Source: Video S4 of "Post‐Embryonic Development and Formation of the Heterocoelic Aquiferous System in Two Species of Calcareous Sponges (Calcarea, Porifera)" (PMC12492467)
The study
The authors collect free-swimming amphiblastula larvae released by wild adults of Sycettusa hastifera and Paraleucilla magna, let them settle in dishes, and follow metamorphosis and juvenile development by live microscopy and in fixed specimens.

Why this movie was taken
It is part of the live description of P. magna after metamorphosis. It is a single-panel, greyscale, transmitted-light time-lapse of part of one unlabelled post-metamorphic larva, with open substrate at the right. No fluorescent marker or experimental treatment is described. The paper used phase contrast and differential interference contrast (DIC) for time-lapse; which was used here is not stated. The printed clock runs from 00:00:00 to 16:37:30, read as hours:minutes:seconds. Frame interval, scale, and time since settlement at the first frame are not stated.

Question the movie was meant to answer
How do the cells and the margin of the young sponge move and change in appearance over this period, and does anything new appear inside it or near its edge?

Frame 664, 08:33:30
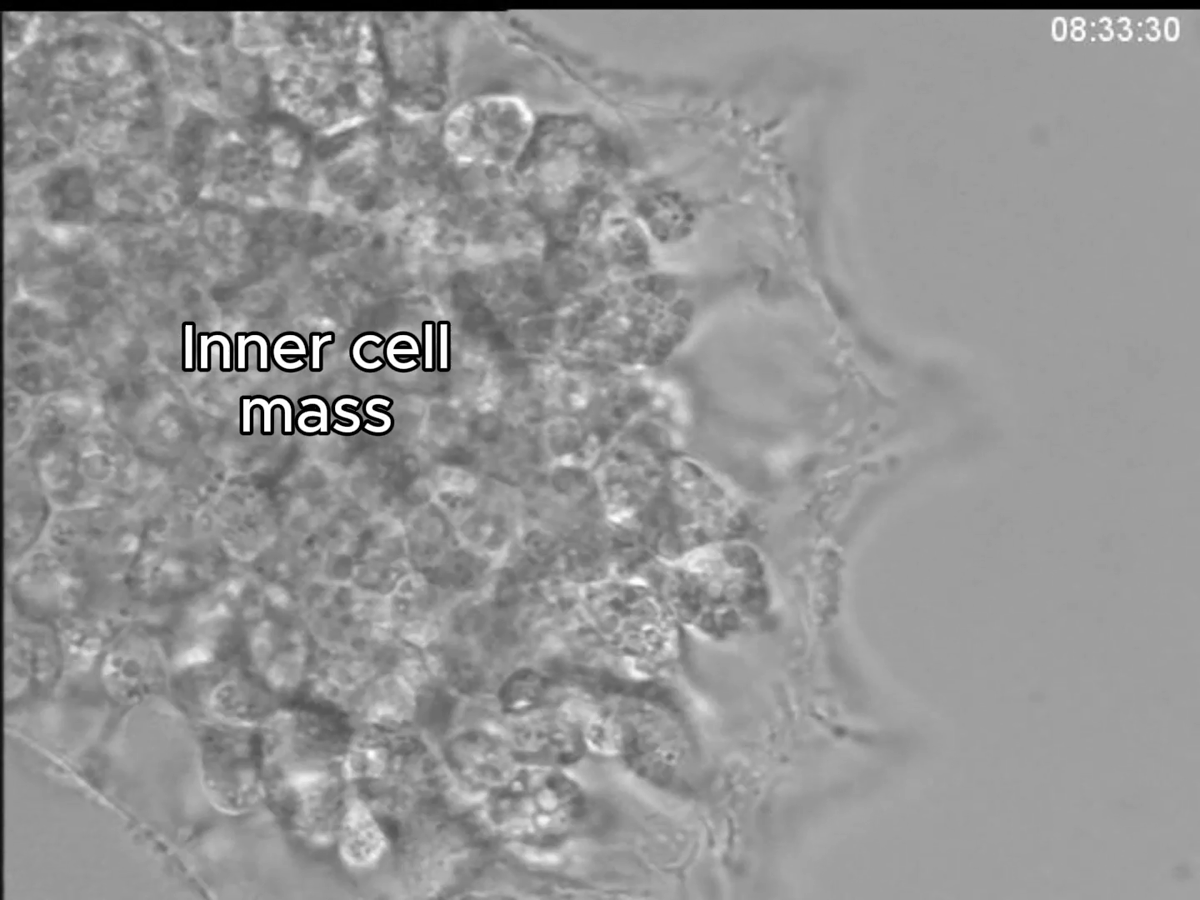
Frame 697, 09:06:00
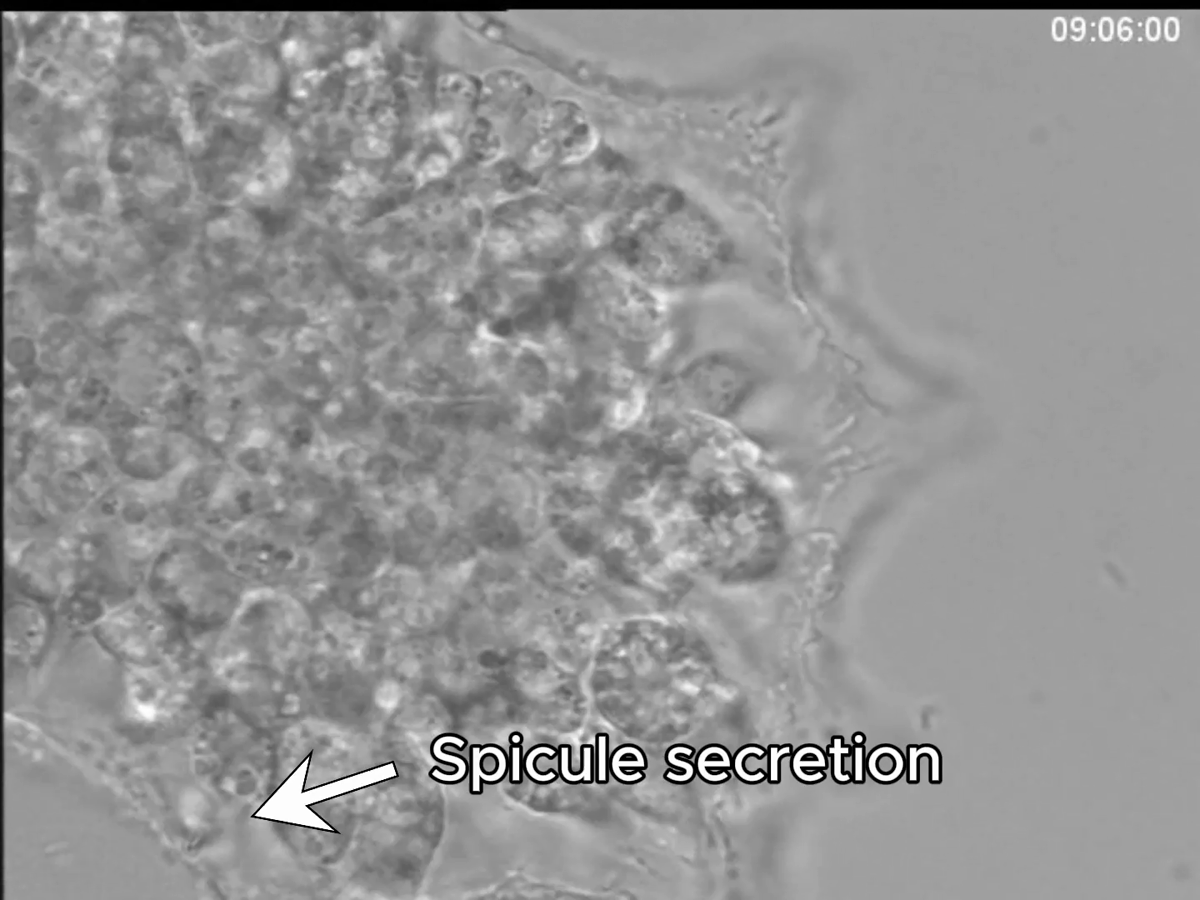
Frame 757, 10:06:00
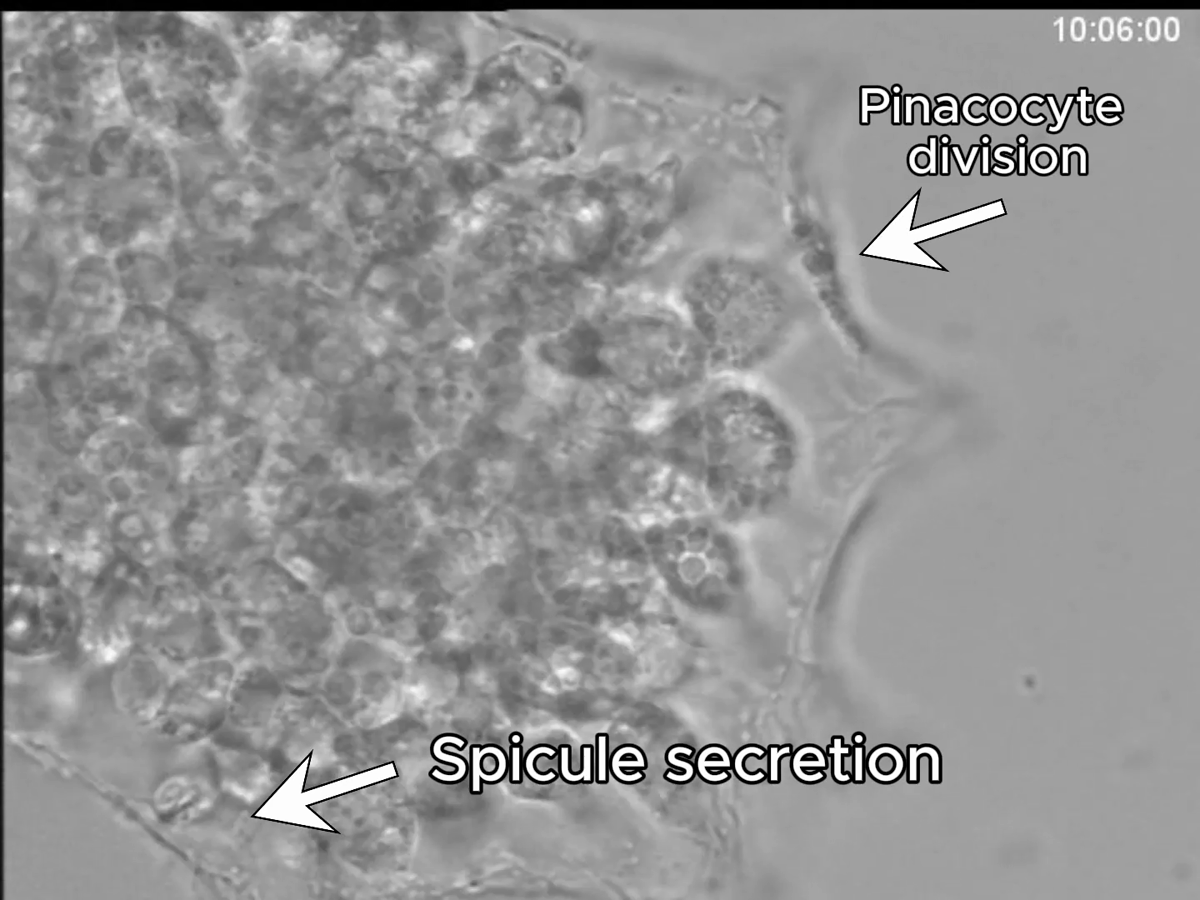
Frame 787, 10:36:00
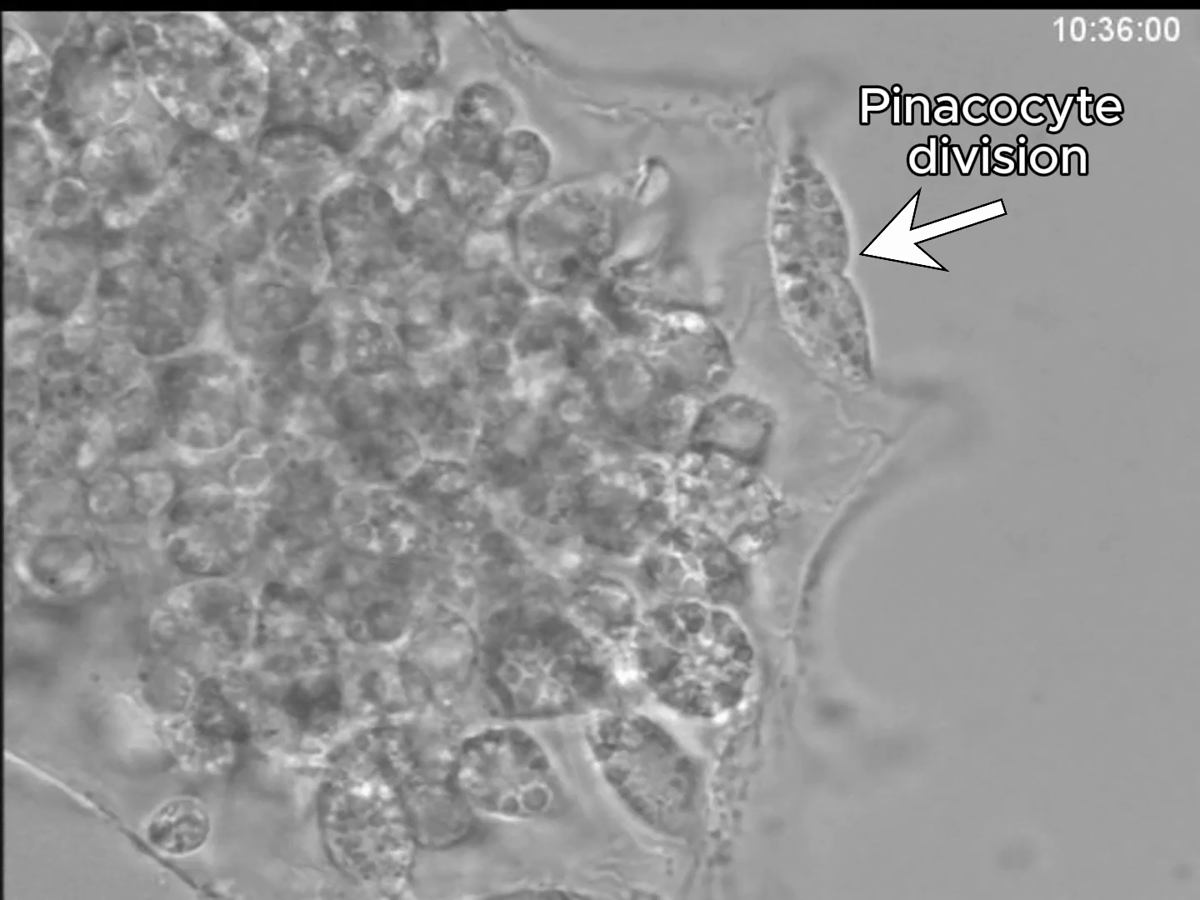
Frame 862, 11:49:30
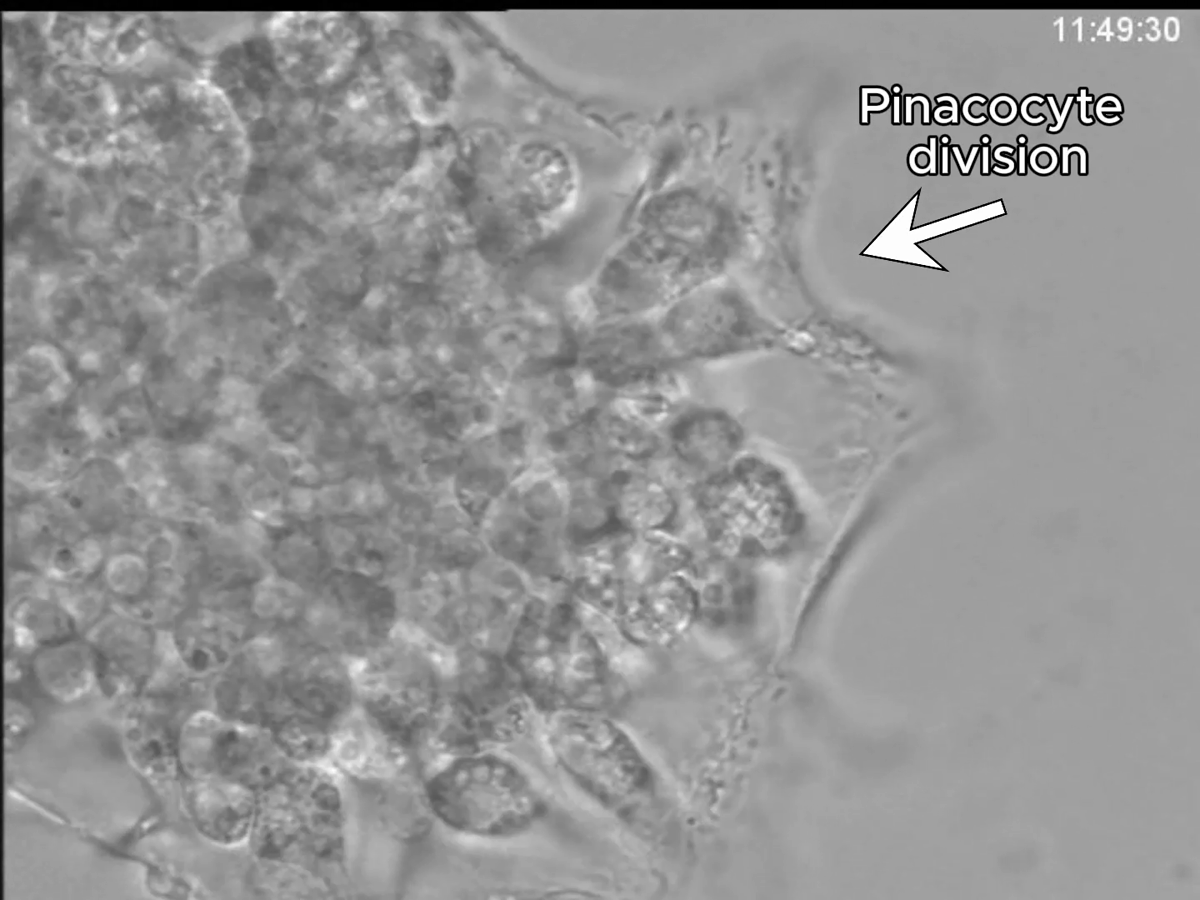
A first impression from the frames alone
The marginal cell swells as an inner granular cell disappears against it: division, insertion or transfer?. Seen: a vesicle-filled inner cell reaches toward the thickening edge at about 09:55-10:06 and touches it near 10:15. The marginal spindle thickens most between about 10:15 and 10:21, while only a tapered remnant of the inner cell remains between spindle and rim. A two-lobed spindle and then two bodies follow (10:36-11:01). Inference: a large size increase within minutes is too fast for growth. It could be a flat cell rounding up for mitosis, or the inner cell slipping into the covering beside the resident cell, or passing material to it. Insertion would mean the covering gains cells by recruitment from inside as well as by division, and would change the reading of this labelled event. The smooth single outline at 10:26-10:34 still favours one cell.

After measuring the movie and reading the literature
Inner cell body enters rim before division
In one of two labelled divisions in a single young calcareous sponge, an inner granular cell body shrank away against the thin outer rim within about ten minutes as the rim cell swelled and then split, and one of the two daughters later seemed to send a body back inside; one stalked skin cell may explain this, but it was not tested with any membrane or nuclear label.

The key tests for any one-cell or two-cell reading, membrane continuity, a nuclear count and a focal series, cannot be run on this unlabelled single-plane movie. What follows rests on one event in one juvenile, and on 1 of its 2 labelled divisions.

The observation is real. Between 10:13:30 and about 10:25 the rim cell grows roughly five-fold in traced area (2481 to 12727 px2) while the inner granular cell falls from 7998 px2 to nothing, a loss equal to about 78% of the gain. The clock is continuous and the mass texture steady, but the inner cell itself blurs, so it also moves in depth. The spindle keeps one outline for about ten minutes, then furrows at 10:36-10:37:30.

The alternatives offered omitted a known sponge cell shape. Covering cells can be T-shaped: a thin outer plate with the nucleated body hanging inside on a fine bridge, as described in Halisarca; T-shaped exopinacocytes occur in calcareous Leucosolenia. Here a dark band lies between inner cell and rim at 713-741, the last piece lies on the rim with a strand trailing to the mass, and after division one of two daughters loses rim area as an attached inner body appears beside it. I commit to one stalked pinacocyte at about 50%.

Several results go against it. The first labelled division shows no such loss of an inner body. Another stalked body slides in and out without dividing, so surfacing need not be part of division. Summed traced area rises 36% by 785 and 58% by 789, and the lower daughter's sum rises 36%, so another cell docking is possible. My neck measure is not specific. The rim's bright inner contour persists, and the inner cell cannot be followed securely before frame 713. Insertion of a separate cell therefore keeps about 25%, and rounding of the rim cell with a coincidental departure about 20%. Contact alone caused no swelling in one example.

The paper prints what appears to be this event as Figure 2j. Its text says pinacocytes divide; its caption says inner-cell-mass cells divide and become basopinacocytes, at 2 h, where the clock reads about 10:40. That discrepancy is visible in print; its cause is not known. Swelling and re-sinking are not mentioned in the passages I read. Figures 1 and 3-6 were not opened.

New, if the reading holds, is only the live sequence of a body entering the rim, dividing and partly returning. The three other movies opened hold no comparable division in the frames sampled. Membrane label plus nuclear dye in three dimensions would decide.

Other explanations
1. A separate inner cell inserts beside or merges into the resident marginal cell (about 25%). For: the same mirrored areas, insecure link before 713, granular cells roam, and Figure 2j's caption says ICM cells divide and become basopinacocytes. Against: single outline for about 10 min, furrow within about 1.5-2.5 min, a band to the rim beforehand. Nuclei not counted, so separation of two joined cells cannot be excluded.

2. Mitotic rounding of a flat marginal cell, with the inner cell leaving in depth by coincidence (about 20%). For: a flat sheet can hide volume out of plane, which would also explain why summed size rises; the inner cell blurs at 769-771; in the first division neighbours persist. Against: exact timing, trailing strand, no intact cell seen returning.

3. Transfer of material between two cells (about 3%). For: rim vesicles increase at 747-749 on contact. Against: the whole body goes; no channel resolved.

4. Focus, splice or caption artefact (about 2%): continuous clock, steady global texture.

Contact alone does not trigger swelling: an inner cell at the lower rim at 515-521 causes none (1 example).

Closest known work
Nearest opened: PMC4556153 (keyword passages), Halisarca dujardini, a demosponge. Same: T-shaped exopinacocytes, sunken nucleated body, fine bridge, re-immersion of the body as new ones form. Differs: fixed tissue in regeneration, cells recruited from inside, no division. It equally supports the insertion rival.

PMC8066720 (keyword passages), review: T-shaped exopinacocytes of calcareous Leucosolenia flatten to spread over wounds. Same class; not linked to division in the passages read.

PMC12492467 (source, opened): labels the event pinacocyte division; Figure 2j caption gives an inner-cell-mass origin.

PMC13336810 (keyword passages): review of Calcarea development; granular cells assumed to give pinacocytes, marking still needed.

PMC7132200 (not opened, abstract): mitotic rounding in Drosophila epithelium, general parallel.

Left as possibly new: one live sequence of a body entering the rim before a division and one daughter's body apparently going back in.

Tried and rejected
Corner registration: unstable, not used. Kymographs: show inner body giving way to rim body but mixed with mass cells. Neck contrast: not specific, high in bins where it should not discriminate (661-681, 861-881, 777-787), low at 881-901 (1.4) and 787-801 (6.2); kept only as weak support. Back-tracking before 713: identity not secure. First labelled division as a second case: vesicles collect along the rim, a clear middle forms, split about frame 485, neighbours persist; does not show an inner body being lost. Its upper daughter's bulk may move inward at 501-525, but overlapping granular cells prevent a count. Tracings were not repeated or blinded.

